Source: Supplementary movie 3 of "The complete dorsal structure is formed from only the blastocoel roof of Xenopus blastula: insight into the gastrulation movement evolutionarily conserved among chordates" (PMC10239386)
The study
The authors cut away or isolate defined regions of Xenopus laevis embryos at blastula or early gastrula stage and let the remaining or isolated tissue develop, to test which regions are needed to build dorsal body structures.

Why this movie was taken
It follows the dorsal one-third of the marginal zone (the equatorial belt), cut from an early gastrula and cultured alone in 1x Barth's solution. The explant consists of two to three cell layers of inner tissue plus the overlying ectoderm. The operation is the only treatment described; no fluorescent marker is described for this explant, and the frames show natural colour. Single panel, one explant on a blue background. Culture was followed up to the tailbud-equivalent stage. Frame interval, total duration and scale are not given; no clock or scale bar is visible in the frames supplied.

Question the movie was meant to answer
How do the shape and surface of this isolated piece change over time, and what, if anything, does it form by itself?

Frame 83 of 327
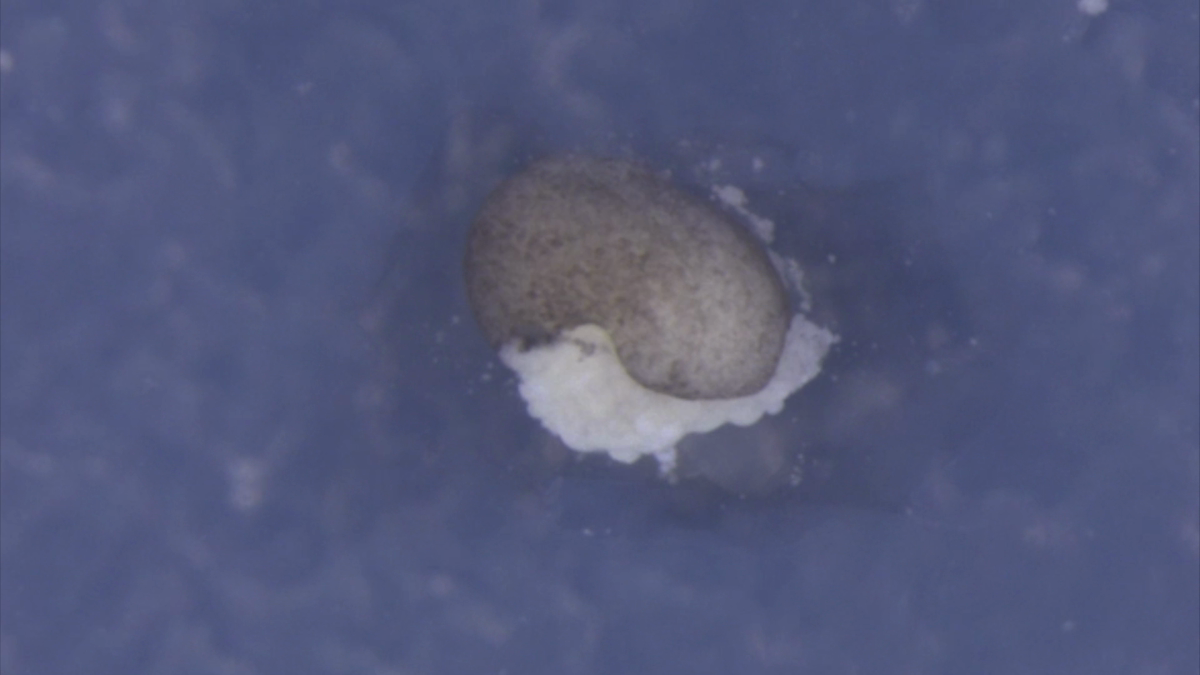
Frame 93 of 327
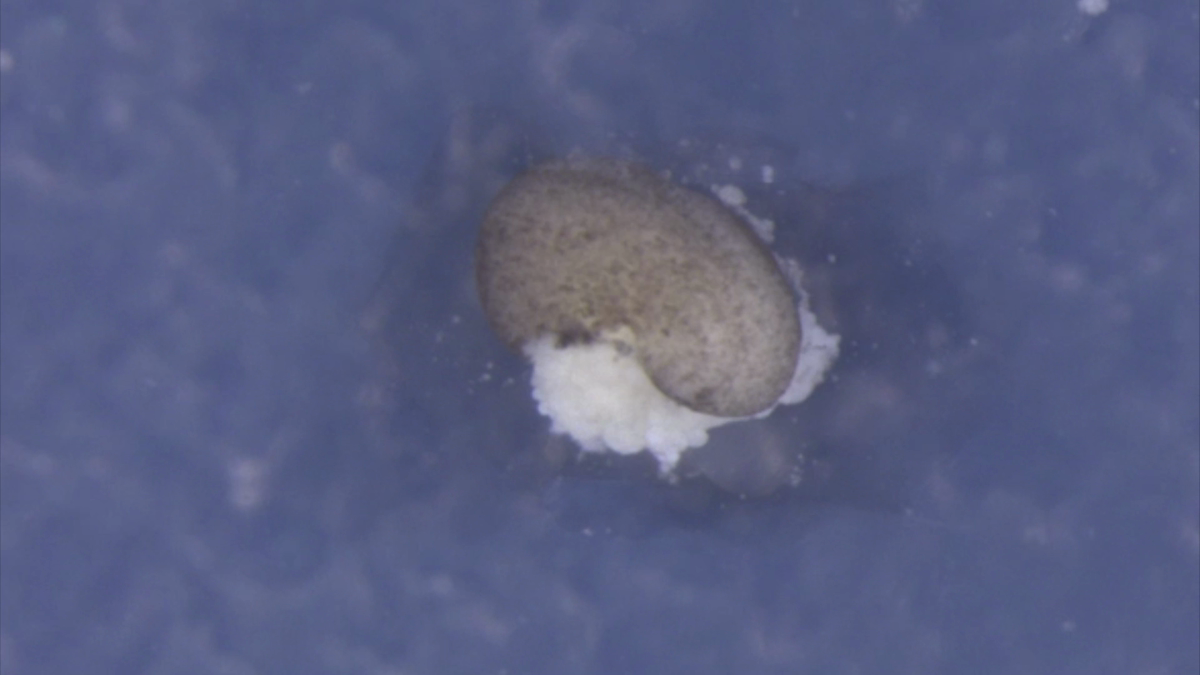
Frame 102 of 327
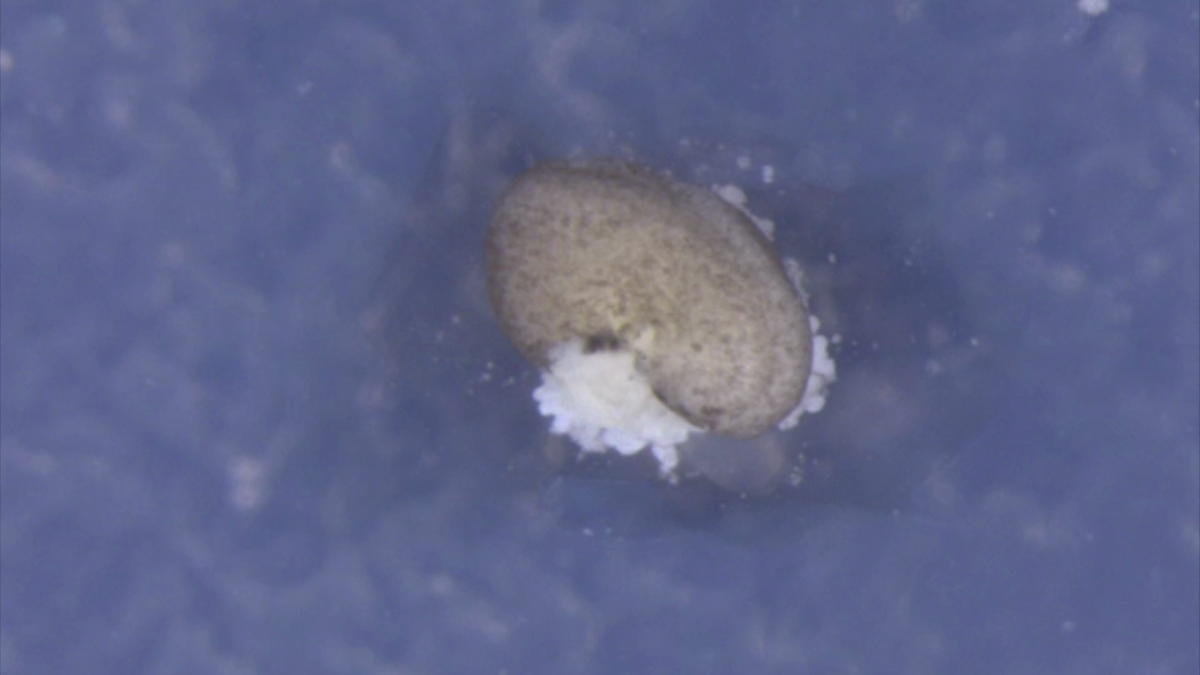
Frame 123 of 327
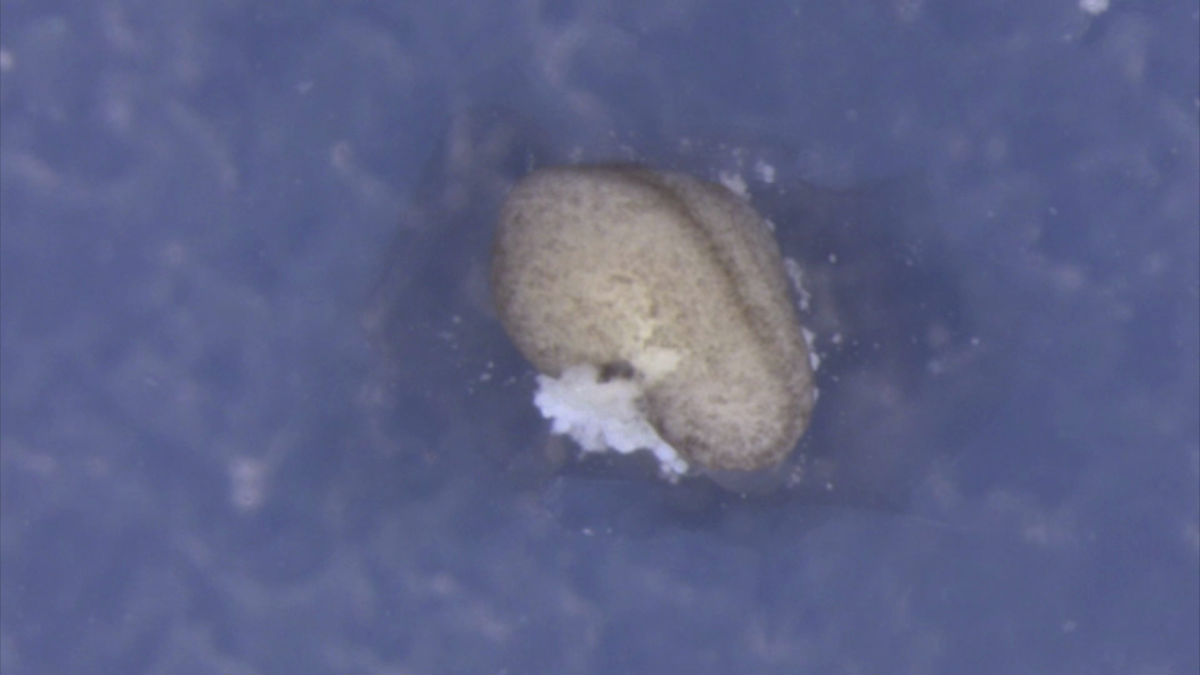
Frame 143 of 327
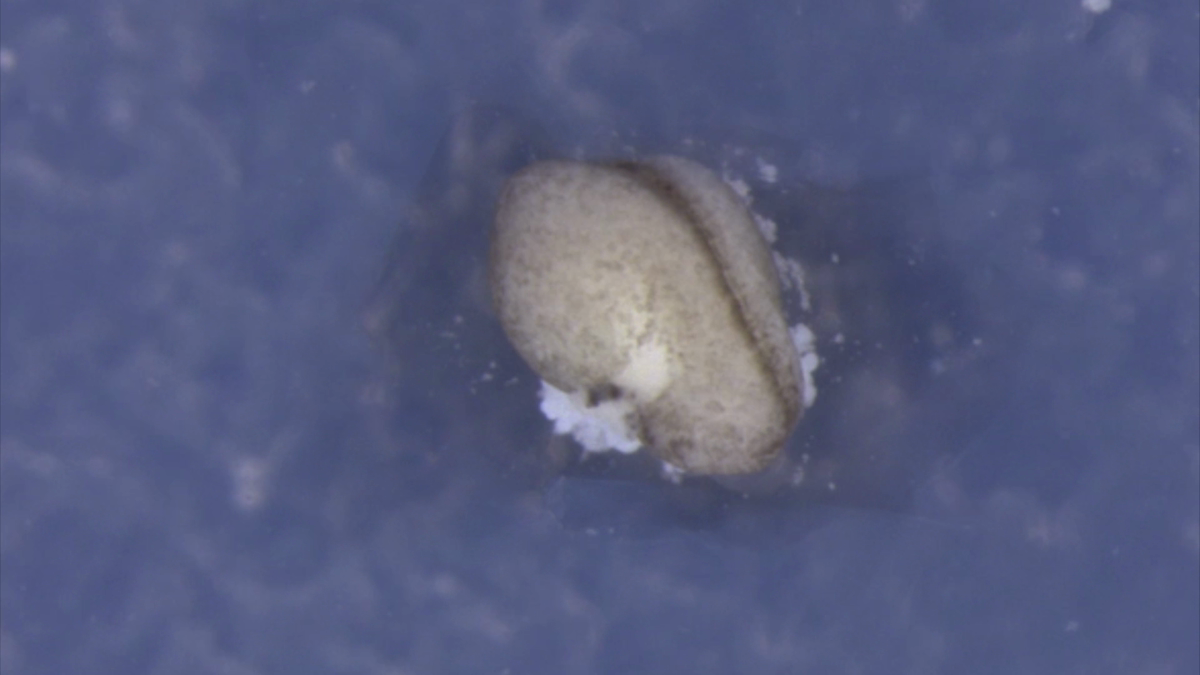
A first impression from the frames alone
The wound nearly closes, then reopens as the furrow forms on the opposite flank. Seen: the yolky tongue shrinks to a small point by about frames 93-102, with pale streaks and pigment specks converging on it like a pucker. It then grows from about frame 112 into a smooth, rounded patch. The furrow first shows on the opposite flank in frames 112-122 and deepens while the patch widens. Established: actomyosin tension closes wounds in Xenopus ectoderm, while neural folding and axial extension pull on the adjacent epithelium. Inference: the piece may have limited ectoderm, so folding or bending on one side could overcome the closing edge on the other. Endoderm pushed outward, or a slow roll, could look the same. The notes describe both events but do not link their onsets.

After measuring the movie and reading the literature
A nearly sealed frog wound reopens during folding
In one isolated piece of frog embryo, skin left only a small gap over the exposed yolky tissue, and that gap then widened from about the time a neural furrow appeared on the other side; why it widened cannot be settled from this one film.

What cannot be shown comes first: this is one explant, with no replicate, side view, force measurement or perturbation. The widening is seen; its cause is not.

The isolated dorsal piece begins with a broad face of yolky deep tissue. Pigmented skin advances, and by frames 84-108 dark strands cut off a small notch at the top of the pale tongue. The first reader took this notch for the whole wound. The rest of the tongue is still large at frame 102, then whitens, crumbles and stays as debris. So most of the wound was covered or shed, and a small window was left.

The window does reopen. It holds at 280-324 px from 106 to 114, begins to grow at about 116, passes 1500 px by 140 and ends near 8400. On the opposite flank a faint groove is visible from about 104-110, and its measured darkness climbs from about 116-120 to a peak near 164-172. The onsets agree within about ten frames, but order is unresolved. The only frame jump comes later, at 203/204, and drift is about 6 px.

Skin tracks fan away from the window, along the body at both ends and toward the furrow beside it. That fits skin being carried off by folding and lengthening. Yet skin on the far side of the window also moves toward the furrow, so much of this motion is shared, as a roll would give; and below the window the motion is almost wholly along the body, which suits extension better than folding. No stretching was found between window and furrow over 154-202, with a noisy tracker, and the attempted edge-furrow correlation was near zero but invalid in its early frames. Growth is fastest at 260-280, when the dark bridge leaves with debris, which looks like a seam letting go.

The mechanism would not be surprising. Xenopus surface ectoderm is moved passively by the neural plate (PMC9340557), and embryos without blastocoel roof have reduced ventral epidermis (PMC4402005).

None of the four other movies repeats the sequence. In movie 1 the yolk is never covered. In movie 4 a wound closes and is not seen to reopen, but the explant turns over. The source text read does not mention the event; Suppl. Fig. 2, which shows this explant, could not be viewed.

Verdict: a real event, redescribed, in 1 of 1 explant; folding as its cause remains open. Side views of replicates, or cutting the skin between furrow and window, would decide.

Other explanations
1. Roll of the explant bringing a bare ventral area into view (about 30%). For: much of the skin motion is shared across the window, the furrow moves toward the rim and skin sweeps quickly before frame 104. Against: a rigid roll does not give a fan of directions. How much of the growth roll can give was not measured.
2. Endoderm pushed outward by swelling or internal extension (about 20%). For: the window becomes smooth and rounded and keeps growing. Against: nothing decisive; needs a side view.
3. Failure of a false seam (about 10% as sole cause; likely for the second burst). For: the dark bridge leaves with debris at 255-280 when growth peaks at 88 px/frame. Against: the first growth starts at 116, with the bridge still in place.
4. Drift, splice or exposure artefact (below 1%): checks and direct viewing.

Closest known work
Nearest opened: PMC9340557 (passages): in Xenopus, surface ectoderm is coupled to the neural plate and moved passively by it, fastest during apical constriction. Same: skin carried toward folding neural tissue. Differs: passages read describe no closing wound being reopened.
PMC4402005 (opened, passages): embryos without blastocoel roof form dorsal structures with reduced ventral epidermis. Same: too little epidermis. Differs: no close-then-reopen time course in passages read.
PMC3820245 (abstract only): two-phase Xenopus embryonic wound closure. PMC5896886 (abstract only): explanted marginal zones pull with over 4 microN after gastrulation.
PMC10239386: source.
Left as new: one instance of a small residual gap widening again at about furrow onset.

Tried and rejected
Whole-explant threshold outline lost parts of the body. First left-hand flow points sat on debris; redone on skin. Automatic furrow tracking locked on background until about frame 150, so the near-zero correlations are not a valid test either way. Bare-yolk segmentation in movie 1 failed twice; only a by-eye reading is kept: the skin strip narrows over 90-160 with a groove from about 110-120, and the narrowing begins before the groove is clear. Withdrawn from my first draft: that roll could not give enough growth (not measured), and that the furrow had faded by 260-280 (it had left the measuring lines).

